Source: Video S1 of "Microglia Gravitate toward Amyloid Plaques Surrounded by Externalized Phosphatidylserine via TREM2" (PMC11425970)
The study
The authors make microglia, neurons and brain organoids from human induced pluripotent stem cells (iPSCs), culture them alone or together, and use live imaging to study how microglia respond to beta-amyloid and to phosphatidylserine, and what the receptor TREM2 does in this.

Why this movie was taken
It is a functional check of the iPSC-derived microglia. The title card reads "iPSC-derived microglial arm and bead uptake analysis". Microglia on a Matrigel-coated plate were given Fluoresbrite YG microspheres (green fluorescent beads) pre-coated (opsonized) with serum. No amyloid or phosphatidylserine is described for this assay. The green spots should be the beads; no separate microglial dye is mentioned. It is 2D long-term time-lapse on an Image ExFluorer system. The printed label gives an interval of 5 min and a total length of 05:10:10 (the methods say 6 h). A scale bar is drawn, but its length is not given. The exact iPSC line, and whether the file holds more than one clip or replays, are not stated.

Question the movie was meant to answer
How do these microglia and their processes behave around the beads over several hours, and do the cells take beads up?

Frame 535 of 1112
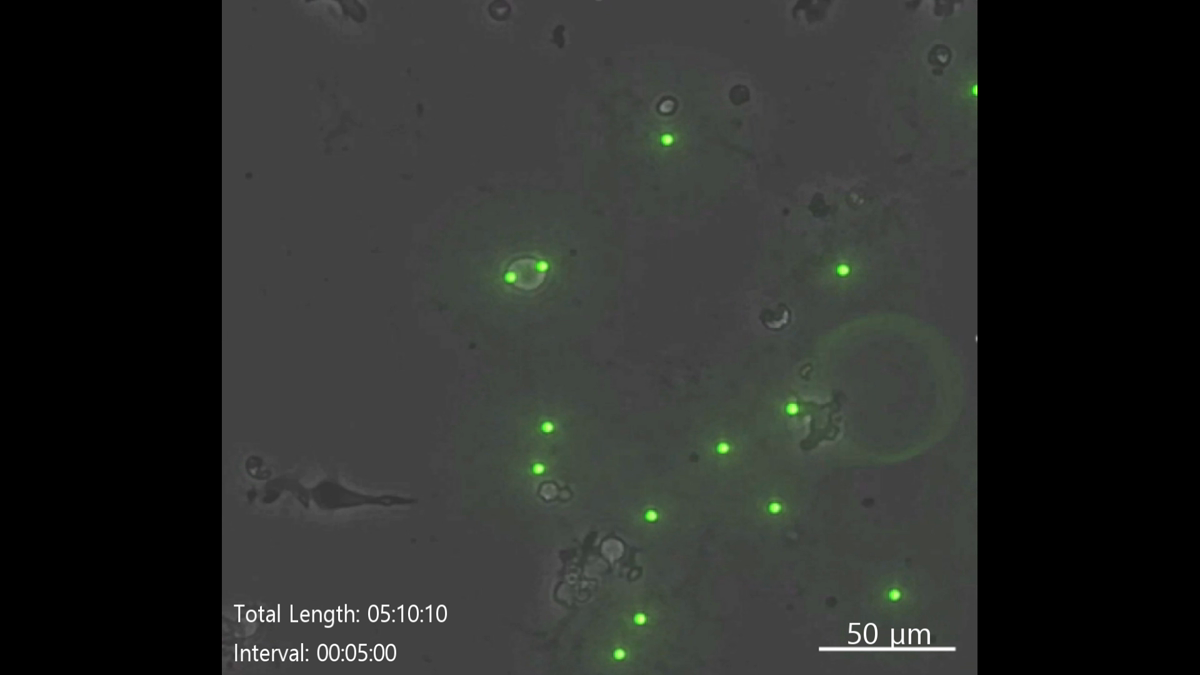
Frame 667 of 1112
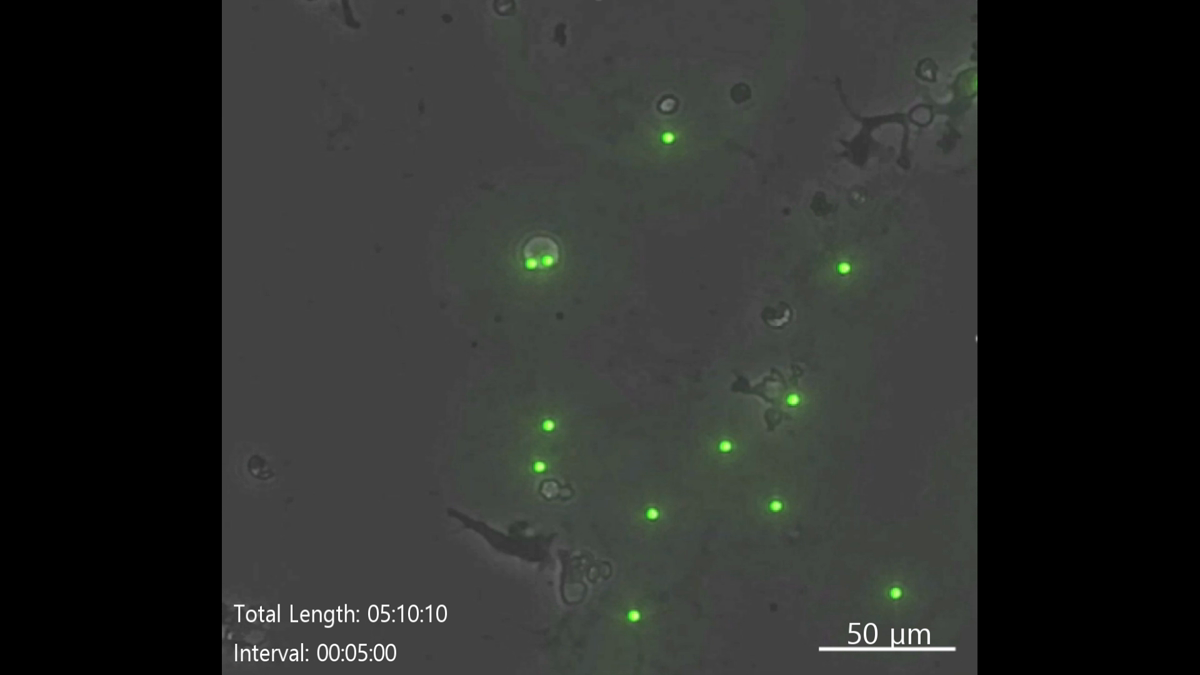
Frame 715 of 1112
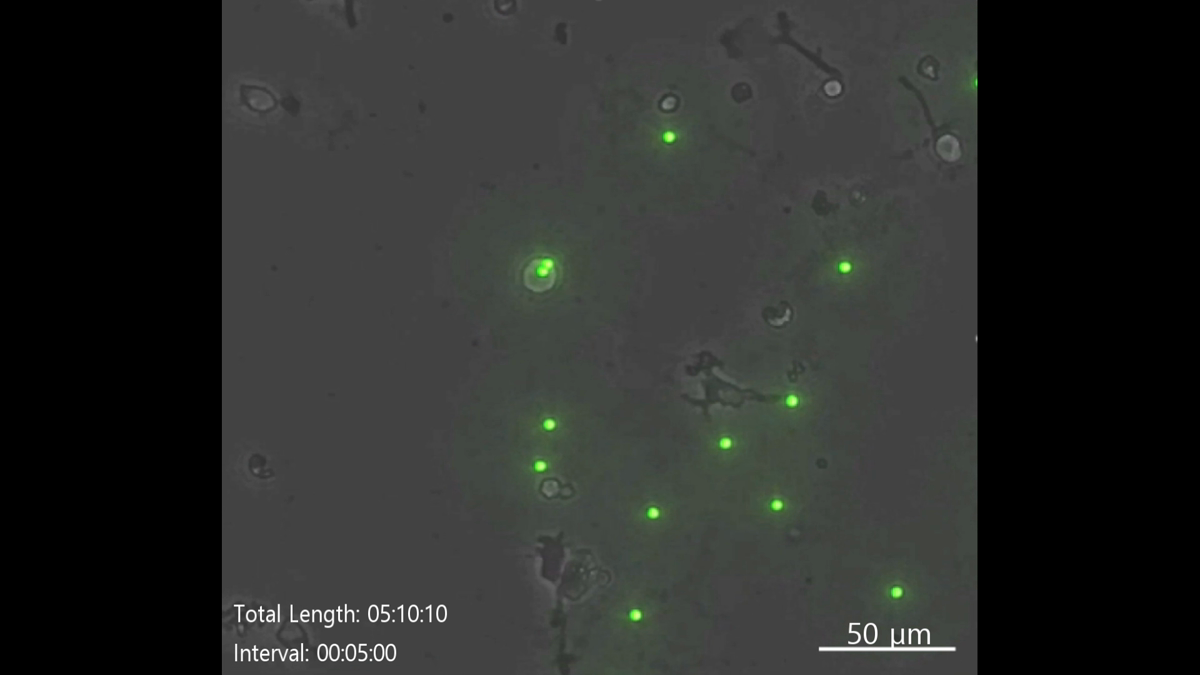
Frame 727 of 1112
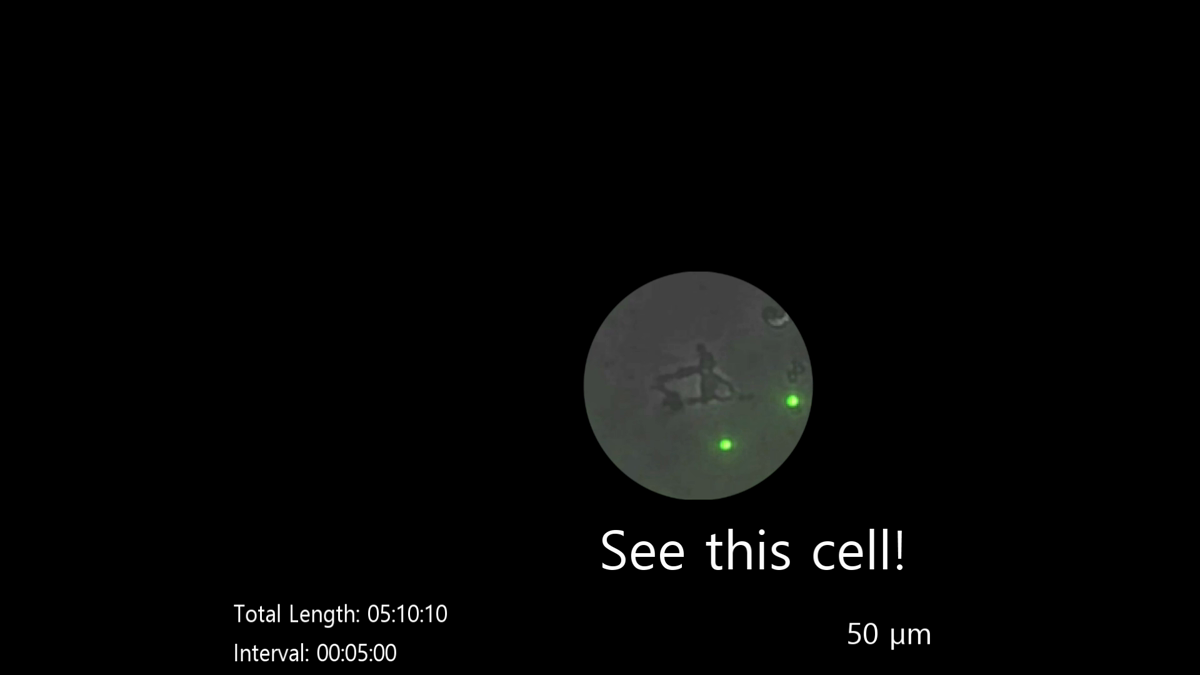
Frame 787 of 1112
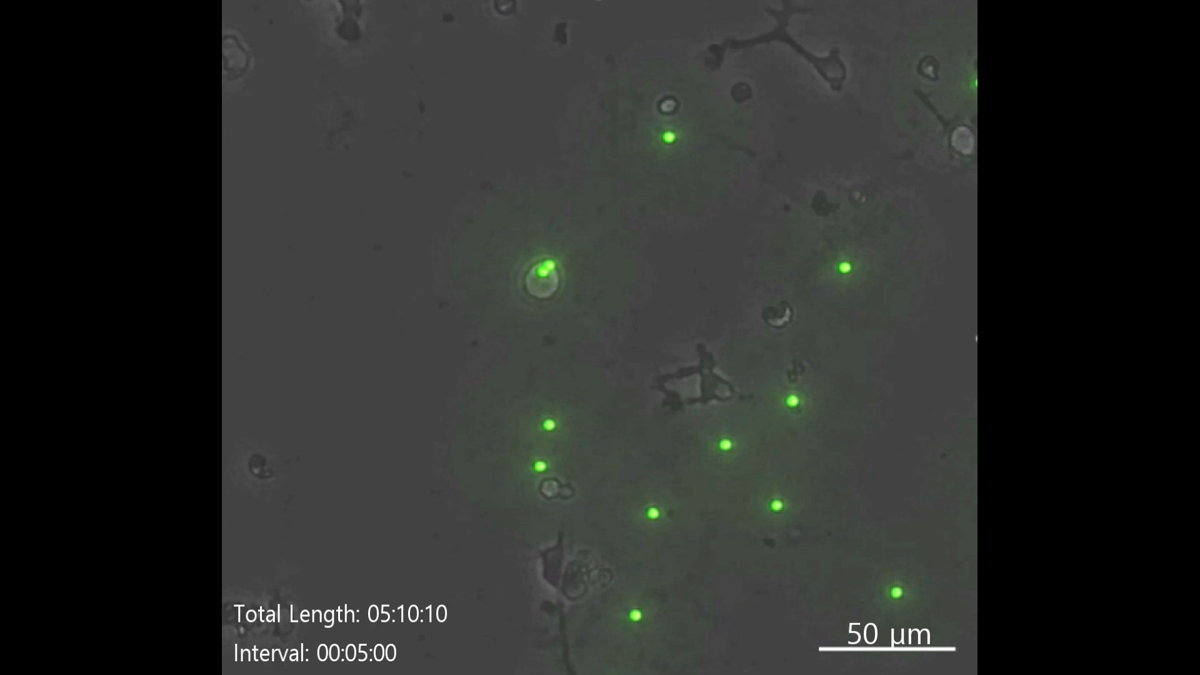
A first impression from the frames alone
The same microglia abandons one opsonized bead after long contact, then captures another soon after its arm arrives. Seen: the ruffled cell stays at one bead's margin from about 513 to 721, changing sides and shape, while the bead shifts only a few micrometres. It withdraws its last tail at 727. It then captures a bead roughly 90 µm from the first, with arm approach at 886 and body and bead joined by 959. Because the cell is the same, the difference is less likely to be a phagocytosis-incompetent cell. Inference: bead adhesion to Matrigel, opsonin density or a change in cell state (rounded and ruffled versus long-armed) could decide the outcome. Contact duration alone does not.

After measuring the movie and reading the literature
One microglia leaves one bead, captures another
In one movie, a single human stem-cell-derived microglia stayed beside one serum-coated bead for about 90 minutes, nudged it and left without it, then pulled a second bead off the plate within about 10 to 15 minutes of its long arm reaching it; why the two outcomes differed was not tested.

No test of cause could be run: the movie has no force, coating, depth or cell-state measurement. What follows rests on one cell and two beads.

The event itself is real. The cell is absent at frame 489 and touches the first bead at 501; its tail is gone by 725. That is about 18 five-minute intervals, or 90 min. The same cell can be followed image by image to the second bead, about 90 µm away. Caption freezes add no real time.

Control beads show that the stage is not the cause. After drift correction they stay mostly within 0.3 µm, while the first bead moved about 3.5 µm in each direction during contact and stayed still afterwards. The cell pushed or pulled it but did not carry it. The second bead was still from 259 to 829, moved about 1 µm when the arm tip lay beside it, and was on the cell by 939-941. It then travelled about 97 µm net. This is capture and transport; being inside the cell is not shown.

So for this pair, longer contact did not mean capture. The reader's possible causes do not gain much. Firmer attachment of the first bead is weakened, because before contact it crept about 1.3 µm while the captured bead was immobile; a tether is still possible. Coating cannot be judged. A change of cell state looked attractive, since the footprint grew from 351-811 to 1,276-1,406 µm². But the cell had already reached 923-1,024 µm² in its last four images at the first bead and still left, and other spread cells left beads H, J and D. By eye, 5 of 7 contacted beads in the field were left and 2 were moved off. Being left is the usual result here, and ordinary variation between attempts is the simplest account.

The source paper shows the capture in Figure S1d and calls it uptake. The earlier visit is not mentioned in the passages and legends I read. Figures 1 and 5 have no bead panel. Two other movies opened have no beads.

The kind of behaviour is known. Zebrafish microglia abort about 40% of phagocytic attempts, macrophages hold surface-bound bacteria for up to 40 min without lifting them, and responsiveness depends on polarity. What is left as new is a single same-cell pair in human iPSC-derived microglia with measured bead motion. It is worth a count in more cells, and no wider claim.

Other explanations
1. Cell state: poorly spread at B1, long-armed at B2 (about 20%, lowered). For: footprint 351-811 µm² through most of the B1 contact, 1,276-1,406 µm² with the arm out; the cell appears between two images, so it may have newly settled (inferred). Against: it was already 923-1,024 µm² in the last four images at B1 (685-721) and still left; the H cell was 640-975 µm² and left; spread cells left J and D. Spreading is not sufficient.
2. B1 stuck harder to Matrigel (about 15%). For: B1 and J were pulled, stayed on the plate and were still afterwards. Against: B1 was newly arrived and crept about 1.3 µm before contact (409-491), while B2 was still within 0.2 µm for about 43 intervals and was pulled off. Stillness is not pull-off force; a tether is possible.
3. Unequal serum coating (about 7%). Not measurable.
4. First contact primed the cell (under 3%). Only the order fits.
5. Identity error, drift or splice (under 3%). Continuous tracking and still control beads argue against it.
Separate and open: B2 may be carried on the surface; it lies at the cell edge at 1035-1047.

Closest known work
Nearest: PMC9674339 (opened, passages). Zebrafish microglia start about 10 contacts per hour, nearly 60% of cups succeed and 40% abort; it cites earlier work that aborts do not depend on the target cell or its distance; branch-mediated engulfment is described and centrosome movement predicts success. Same: microglia both fail and succeed, and long branches capture. Differs: in vivo, dying neurons, no beads.
PMC3791455 (opened, passages): macrophage filopodial contacts on surface-bound E. coli last up to 40 min without lifting; pick-up needs a lamellipodium underneath. Same: long contact on an attached target is not enough. Differs: no opsonin, bacteria, macrophage line.
PMC13117700 (opened, passages): macrophages handle opsonised needles and beads one at a time, depending on polarity. Differs: no bead left then another taken.
PMC12486203 (abstract only): BV2 cells migrate persistently after uptake.
Left as new: one same-cell pair in human iPSC-derived microglia with bead motion measured before, during and after contact.

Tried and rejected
Identity swap: rejected by continuous tracking. Stage drift: rejected with control beads. Caption freezes as dwell time: excluded.
Firmer sticking of B1: its pre-contact motion pointed the other way.
Cell spreading as the deciding factor: weakened by a check added in this version, and its probability lowered.
My earlier use of C3 as a refused bead: dropped, because contact by the arm cell was not shown.
Limits: masks merge with debris or neighbours near C3, D, J and after about 941, so automatic contact counts from a check were not used; the 7-bead census is by eye. Positions before about 239 lie under the title card and were not used. Bead J shows 0.5 µm offsets at 301-313 before its main displacement, so not every small shift is a cell pull.

